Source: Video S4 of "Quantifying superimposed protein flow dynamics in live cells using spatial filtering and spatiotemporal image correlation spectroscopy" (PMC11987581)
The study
The authors filter fluorescence time series at different spatial scales before measuring movement by spatiotemporal image correlation spectroscopy (STICS), using simulations, endothelial cells and dendritic cells.

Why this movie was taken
To compare unfiltered and filtered versions of one recording. It appears to show immortalised human umbilical vein endothelial cells (HT-HUVEC) stably expressing mRuby3-MYL9, a reporter of nonmuscle myosin II: puncta are filaments on actomyosin bundles, diffuse signal is inactive myosin. Widefield, greyscale, no drug treatment described. Title cards open with "Original Image (OI)"; Gaussian-filtered (blurred, sigma 7 pixels) and heterogeneity map (brightness relative to the local mean, 8-pixel kernel) versions probably follow in sequence, so the clock likely restarts. Frames 15 s apart; printed clock reaches 09:30 min:s. Scale bar present, length not stated.

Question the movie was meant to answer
How do myosin brightness and puncta positions change over time, and what does each version make visible?

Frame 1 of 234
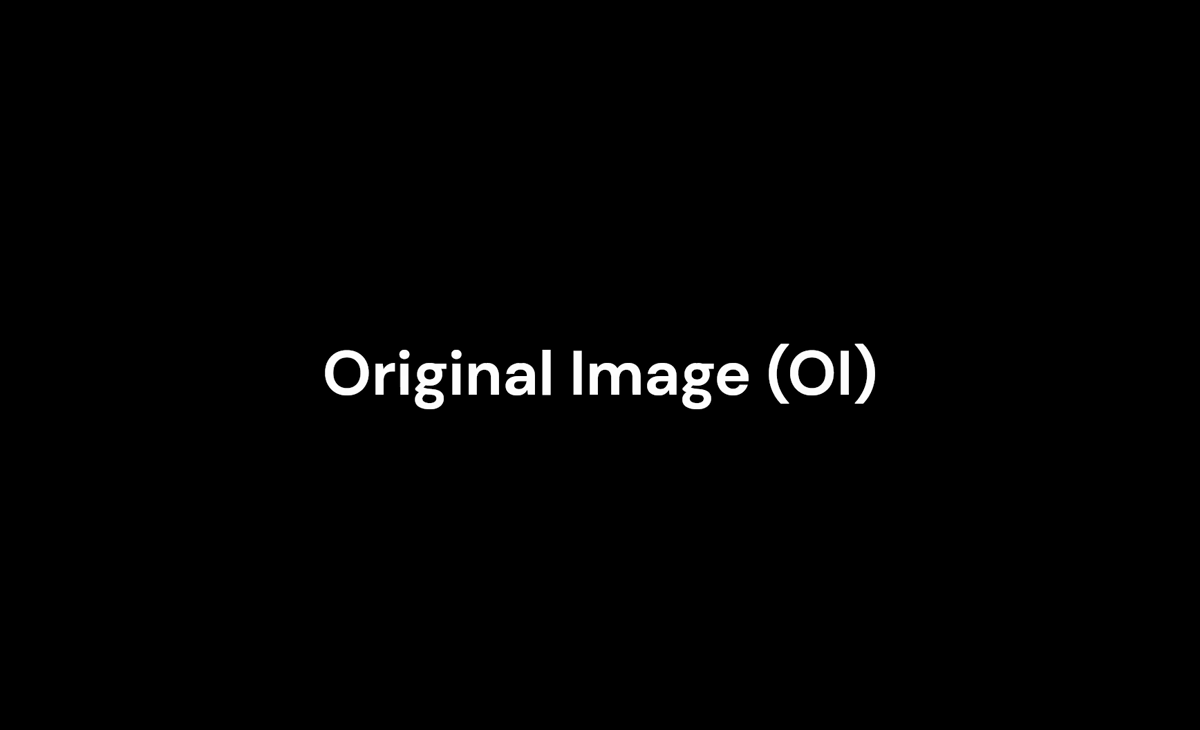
The system is the contractile cytoskeleton of an endothelial cell, probably an immortalised HUVEC carrying mRuby3-MYL9. MYL9 is the regulatory light chain of nonmuscle myosin II. In other work, its phosphorylation by kinases such as ROCK and MLCK, opposed by myosin phosphatase, unfolds the inactive, soluble myosin and lets it assemble into short bipolar filaments. These filaments pull on antiparallel actin, building stress fibres and arcs whose tension is resisted by adhesions to the substrate and neighbouring cells; in endothelium that balance helps set cell shape, migration and barrier tightness.

The reporter marks myosin whether active or not, so assembly has to be read from where it sits: puncta for filaments on bundles, haze for the unassembled pool. Two kinds of change can therefore overlap, filaments being carried along as actin flows or contracts, and local myosin content rising or falling through assembly, disassembly or changes in cell thickness. Comparing unfiltered and filtered versions should help separate them, with no drug described, so any dynamics would reflect the cell's own turnover and tension.

No cell is visible yet: this frame is only the title card for the unfiltered recording, so the starting state of the myosin network remains unknown.

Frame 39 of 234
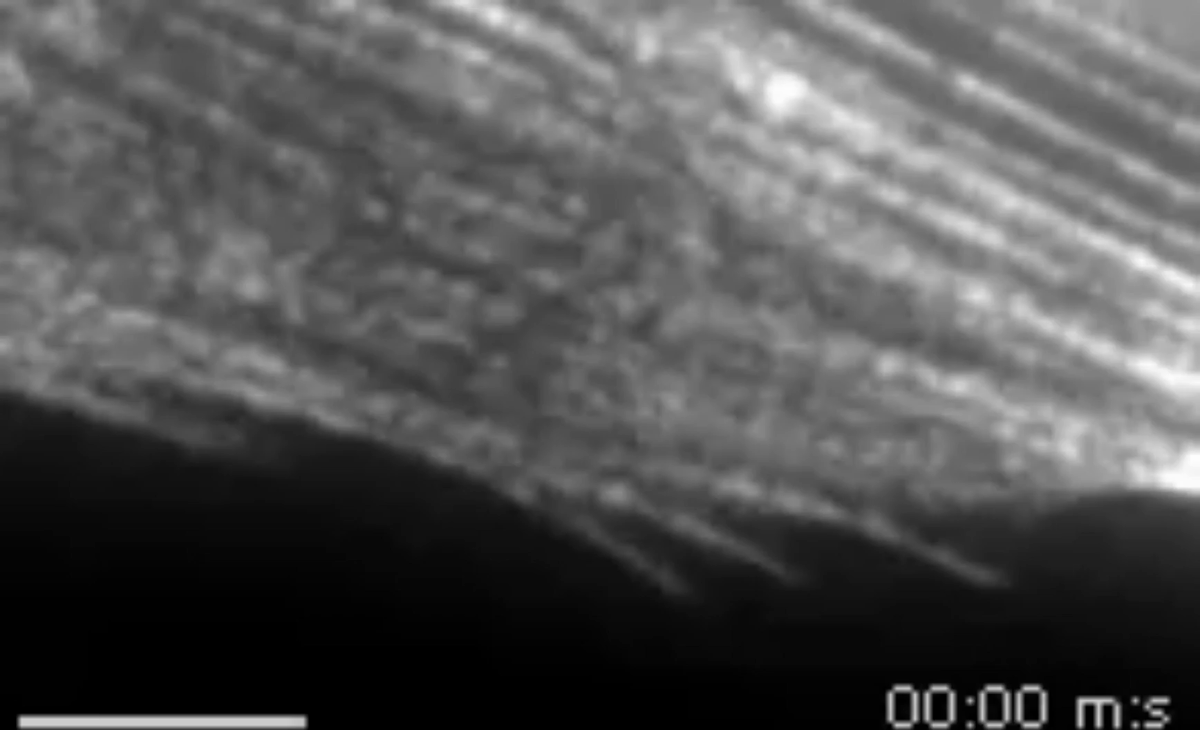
At the recording's start, this endothelial cell already holds an organised contractile network. MYL9 lies along nearly parallel, oblique bundles, strongest on one side, where their beaded signal fits myosin filaments repeated along stress fibres. In other cells such beads alternate with α-actinin crosslinks, so each bundle can shorten while adhesions hold its ends. The shared alignment suggests tension mainly along one axis.

Much of the remaining cell body shows mottled haze with scattered puncta and short, fainter bundles. This is probably unassembled myosin plus less ordered filaments, although widefield imaging adds signal from thicker cytoplasm.

Along the free edge, bundles follow the border, and several taper beyond it as thin spikes. These are probably bundle ends anchored at adhesions, or fibres left as the edge withdrew. A thin, myosin-poor lamella could also extend unseen between them. This baseline at 00:00 gives structure only; no contraction or flow can be read yet.

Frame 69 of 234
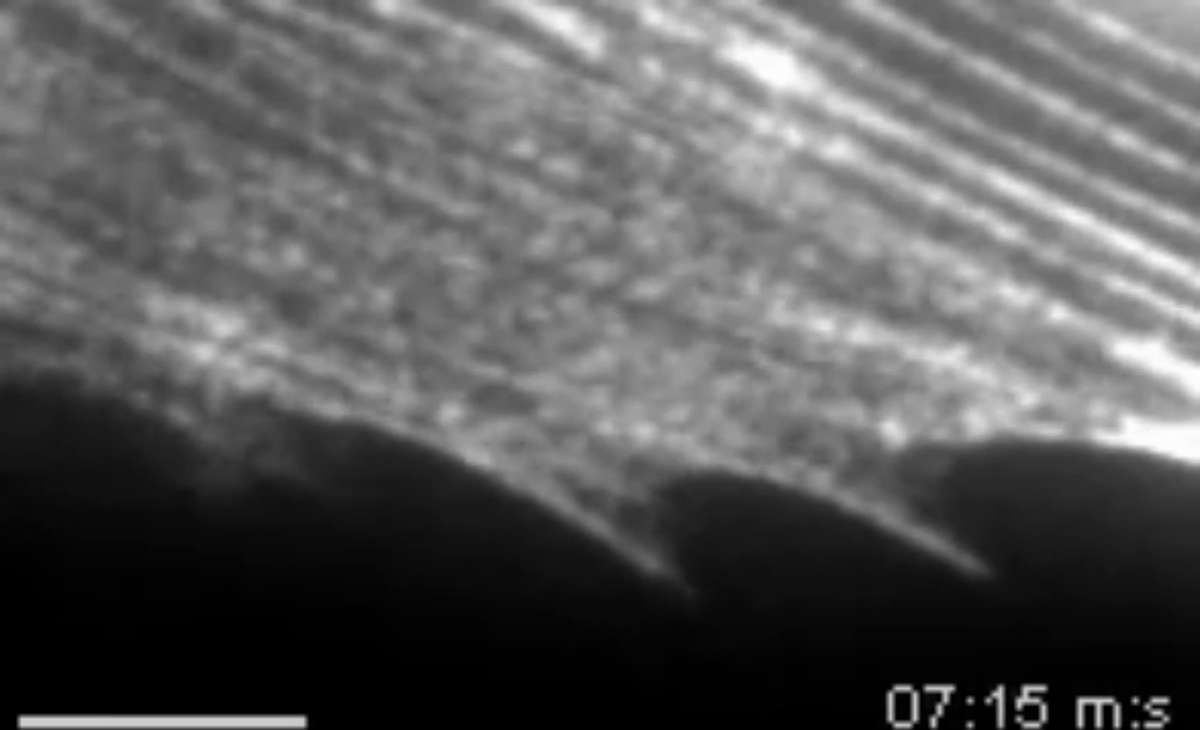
The cell's free edge is being pulled inward between anchors that mostly hold. The arcs deepen steadily from the start and are strongly concave by 07:15. The spike nearer the far end keeps its tip, and the one on the stress-fibre side only begins to draw back after about 06:00. The spike between them shortens from about 00:45 and is absorbed into its neighbour's base by about 05:30, so its adhesion probably let go.

Behind the edge, myosin puncta move inward as a coherent pattern, at about 2–4% of the scale bar per minute, while one spike tip stays still, so the network itself is flowing. In other cells such flow carries arcs that fuse into thick bundles (PMC4714978). The thick fibres persist and drift only slightly away from the edge.

A transient rise in MYL9 signal appears at the far end, is strongest at the field's margin near 04:00, then passes toward the spikes as the area behind it dims. Its crest travels roughly ten times faster than the puncta, which mostly move away from the spikes, so filaments are not simply being carried along. A wave of recruitment and assembly, or thicker cytoplasm passing through, would fit. From about 04:30 a faint ragged fringe outside the far edge suggests a small protrusion or ruffle.

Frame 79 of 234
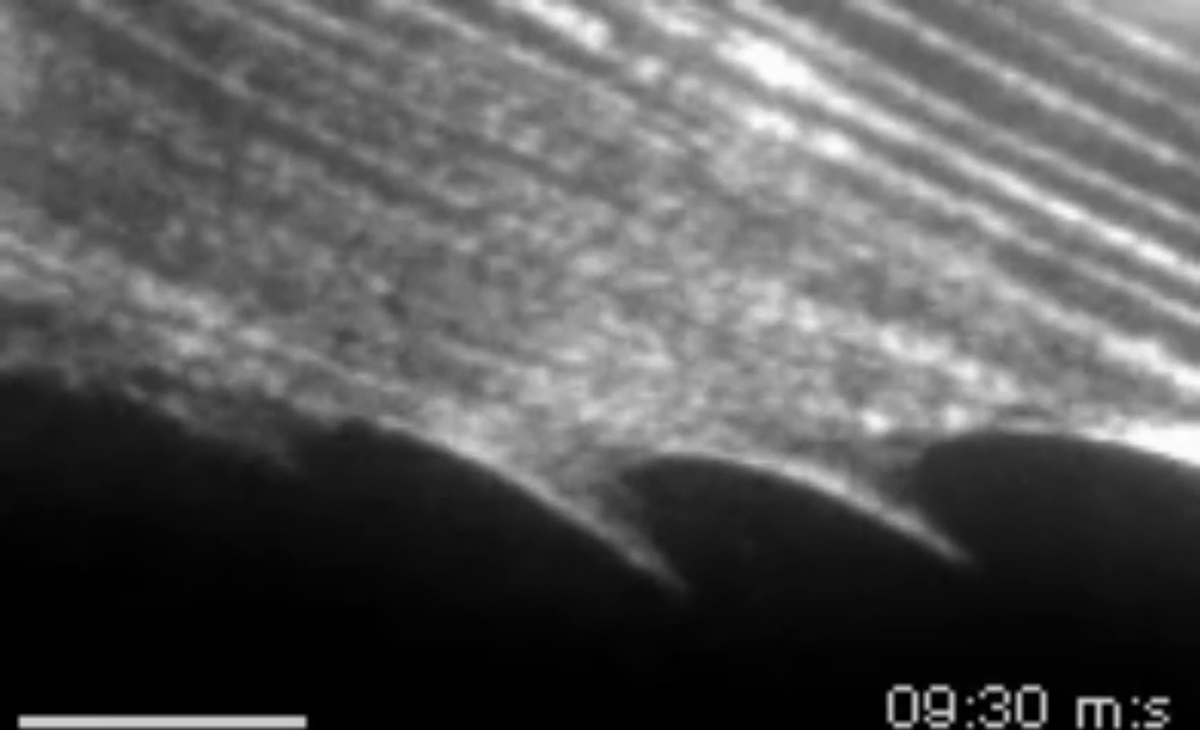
The cell keeps pulling its free edge inward, and one anchor is giving way. The arc between the two spikes cuts slightly deeper, while the spike on the stress-fibre side draws back steadily, its tip by about 9% of the scale bar since 07:15, and its neighbour's tip hardly moves. The first adhesion is probably sliding or weakening under load while the other holds.

MYL9 signal keeps rising behind the spikes at a steady pace, continuing a build-up already under way before 07:15, and forms a dense patch of fine puncta; the cell body toward the far end dims. The puncta brighten about in proportion to the local signal, which an added soluble pool alone would not do. More or brighter filaments could explain that, but retraction piling up and thickening the cortex could look the same. Puncta there flow inward, away from the spike tips, so the patch is not made by filaments carried out toward the edge.

The ragged fringe at the far end shrinks back toward the border, as a collapsing ruffle would. The thick stress fibres barely move, so remodelling is concentrated in the less ordered network near the edge. This is the end of the unfiltered clock.

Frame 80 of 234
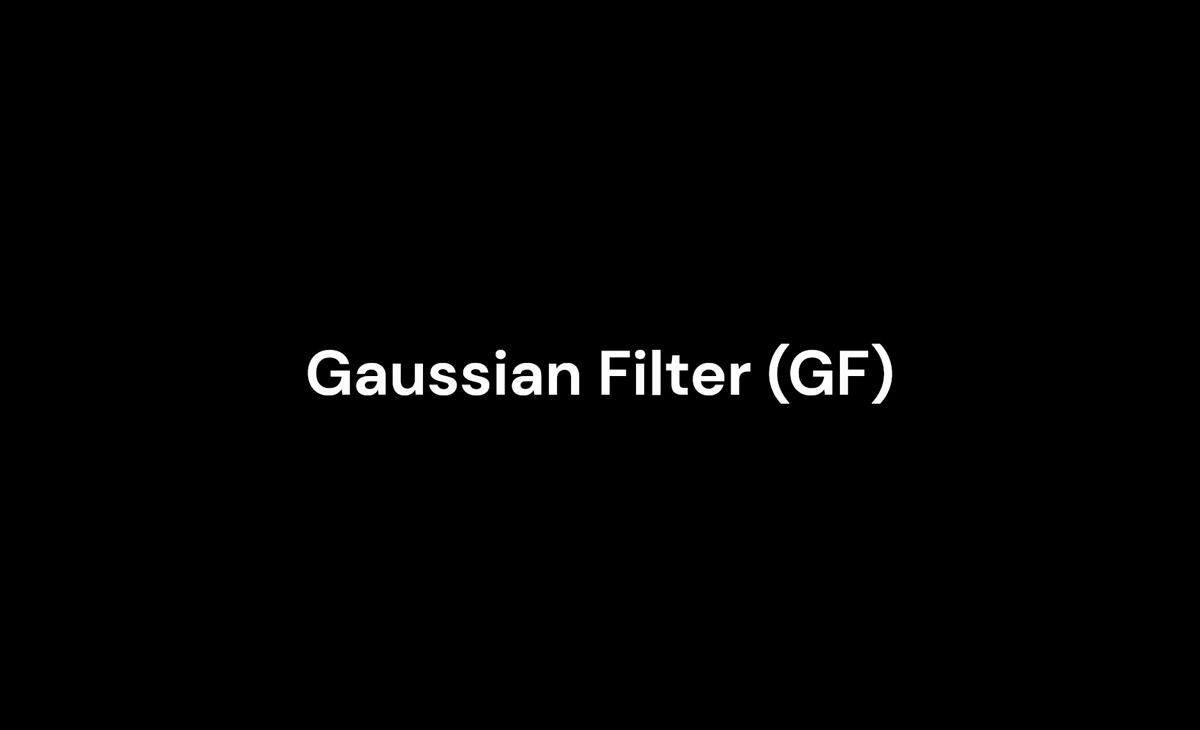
The cell shows no new behaviour here, because this title card only announces the Gaussian-filtered version. The same recording probably restarts, so the disappearance of the stress fibres and edge arcs is not a biological event, and nothing that follows should be counted as a second round of retraction.

Blurring should merge individual myosin filaments with the haze around them, leaving the regional amount of MYL9. That suits one open question: whether the rise that moved along the free edge toward the spikes is a coherent wave of myosin content or just scattered puncta brightening. A smooth travelling patch would favour regional redistribution, by recruitment, cortical flow or thickening cytoplasm. It could not tell these apart, nor show whether the myosin is assembled into filaments, since the blur removes the puncta that report assembly.

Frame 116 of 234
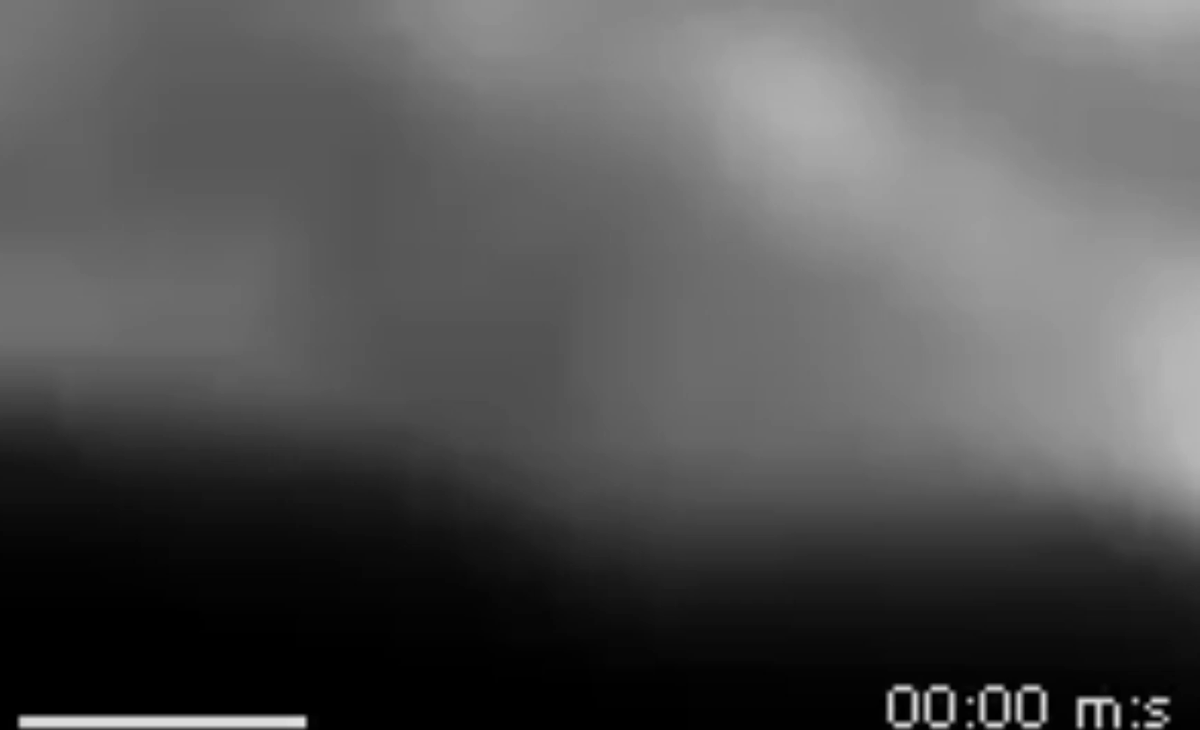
At the restarted 00:00, the same endothelial cell is back in its starting state, now seen as regional MYL9 content rather than single filaments. Myosin is unevenly shared: the stress-fibre side holds the most, as a broad oblique band with local maxima, one of them where that side meets the free edge. The band keeps the bundles' orientation, so their dense filaments probably dominate regional content, although thicker cytoplasm could add to it.

The middle of the cell body is poorer in MYL9, matching the gap that later fills with fine puncta. A modest reserve lies along the far end of the free edge, so the later rise there would build on myosin already present rather than start from an empty cortex.

The spikes have merged into a soft border whose gradual fade comes from blurring, so it says nothing about a thin lamella. This is a baseline only; neither retraction nor a travelling patch can be judged yet.

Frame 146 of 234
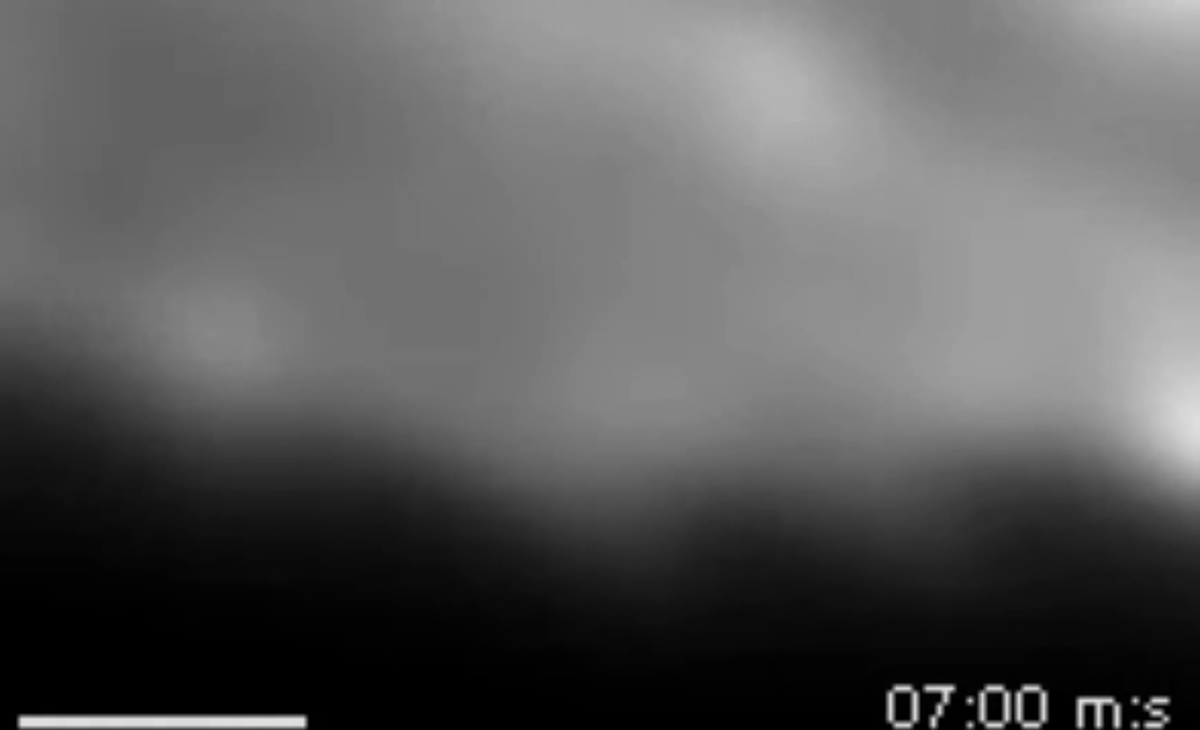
A regional pulse of MYL9 travels through the cell, which answers the open question: this is not just scattered puncta brightening. Signal at the far end rises from about 01:30 and is strongest at the field's margin near 04:00, so it may have begun outside the view. The crest then moves toward the spikes at about a third of a scale-bar length per minute, weakening as it goes. The brightest patch slows near the border and fades by 07:00, but deeper in the cell the poorer middle brightens in sequence; its far-end side peaks near 06:00 and then dims. A fading pool overlapping a growing one would not give that timing, so the rise itself is probably moving. In other cells Rho activity, which controls myosin, can propagate as pulses and waves (PMC7710677); moving thicker cytoplasm remains possible.

The far border withdraws while the pulse builds, mostly between 01:00 and 03:30, and stops near the peak. This order fits recruited myosin pulling the edge in early, although nothing here reports force. The main stress-fibre maximum drifts inward, away from the free edge. The one at the edge grows brighter and more compact until about 06:00, probably as contraction concentrates myosin near an anchor, though it lies at the field's margin.

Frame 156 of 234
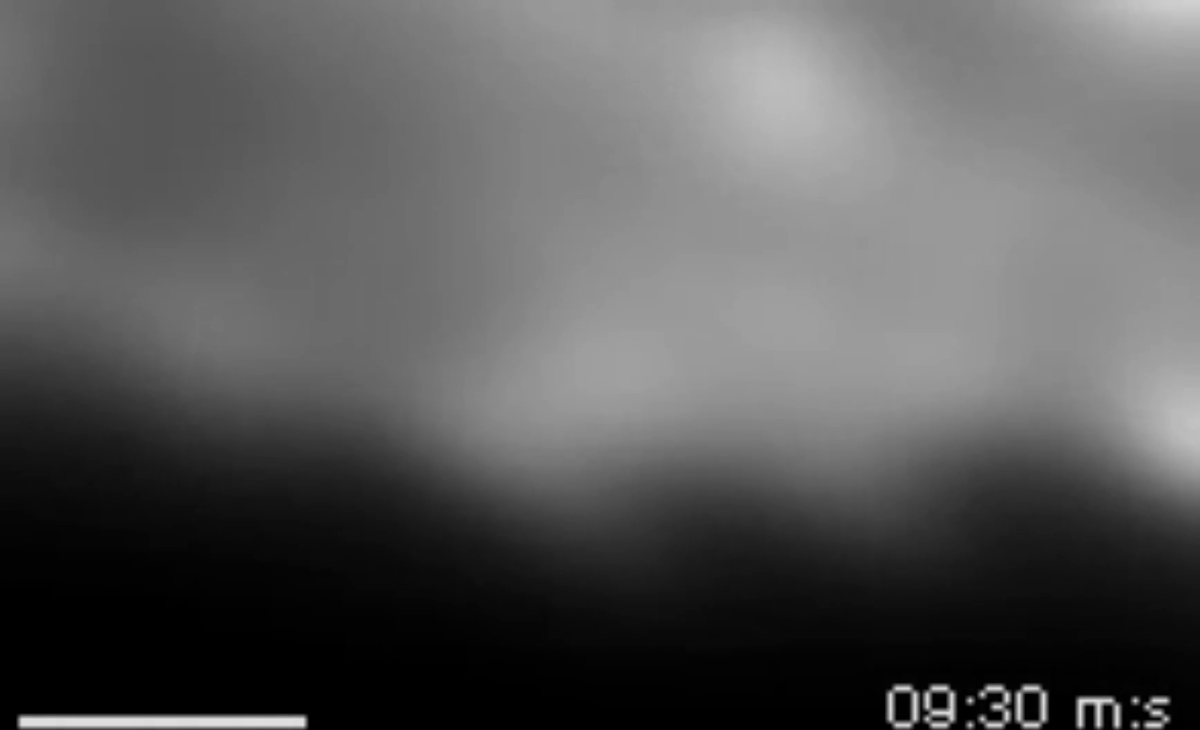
The cell now holds most of its cortical MYL9 behind the spikes, while the far side dims. No single bright patch crosses the gap, but the timing there runs in order: the old patch fades first, the cortex next to it peaks at about 07:45–08:15, and the region behind the spikes is still rising at 09:30, as two broad maxima. This favours a weak continuation of the travelling pulse toward the spikes.

The wave is probably not the whole explanation. The region behind the spikes had already begun rising gradually before 07:00, its parts rise nearly together, and it gains more than the gap does. Local recruitment, or cytoplasm thickening as the edge retracts, therefore probably adds to it. Unassembled myosin diffusing in from the dimming far side could also help supply it.

The far side of the cell body loses content while the middle keeps its gain, so myosin is being redistributed rather than rising everywhere. The concentrated pool at the edge on the stress-fibre side also dims, perhaps as tension or attachment relaxes there, though part may leave the field. The main stress-fibre maximum stays put and brightens slightly, again fitting a stable bundle beside a remodelling cortex.

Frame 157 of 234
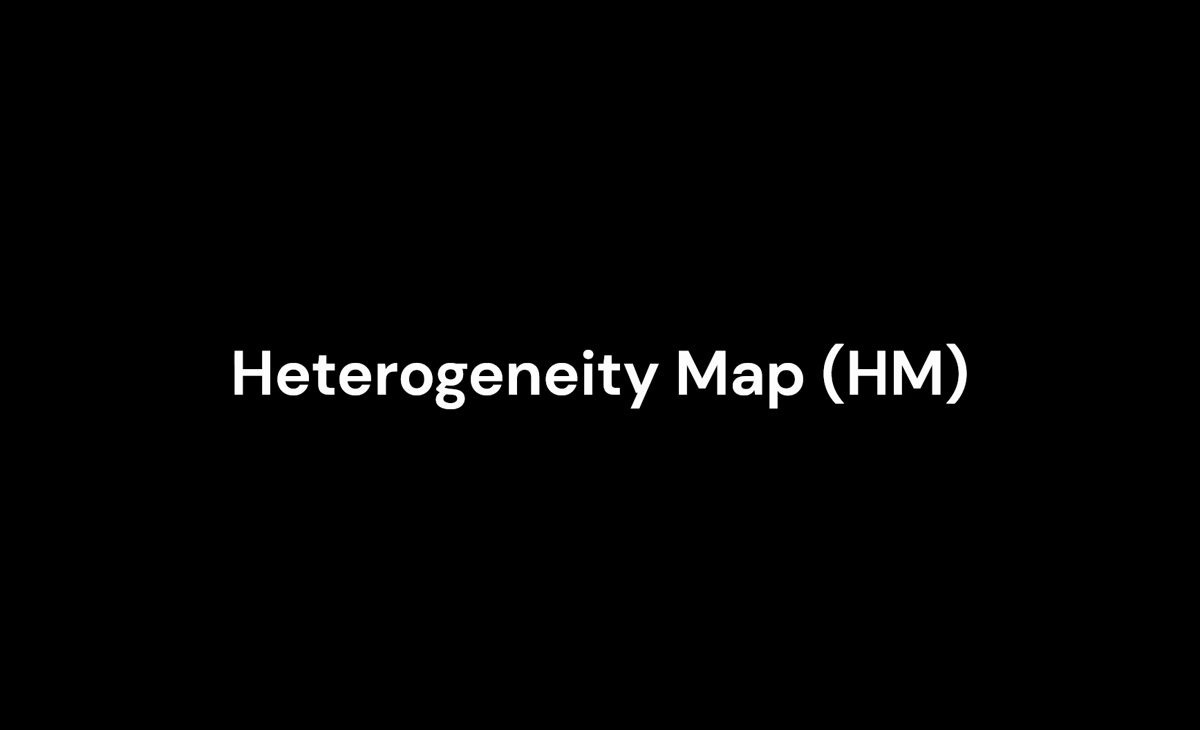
The cell shows no new behaviour here: the signal gives way to a title card for the heterogeneity map, and the same recording probably restarts, so the loss of the cortical pools is not myosin disassembly.

Dividing by the local mean should remove most of the regional differences in MYL9 content and keep filaments that stand out from their surroundings. That suits the question the blurred version left open behind the spikes. If puncta there become more numerous or more distinct, filament assembly is favoured; if regional content rose without them, thicker cytoplasm or unassembled myosin is more likely. Following puncta could also show whether filaments are carried inward with the retracting edge or appear in place, and whether those in the thick stress fibres really stay put.

The map cannot report how much myosin is present, and it may exaggerate the cell border and weak texture where signal is low.

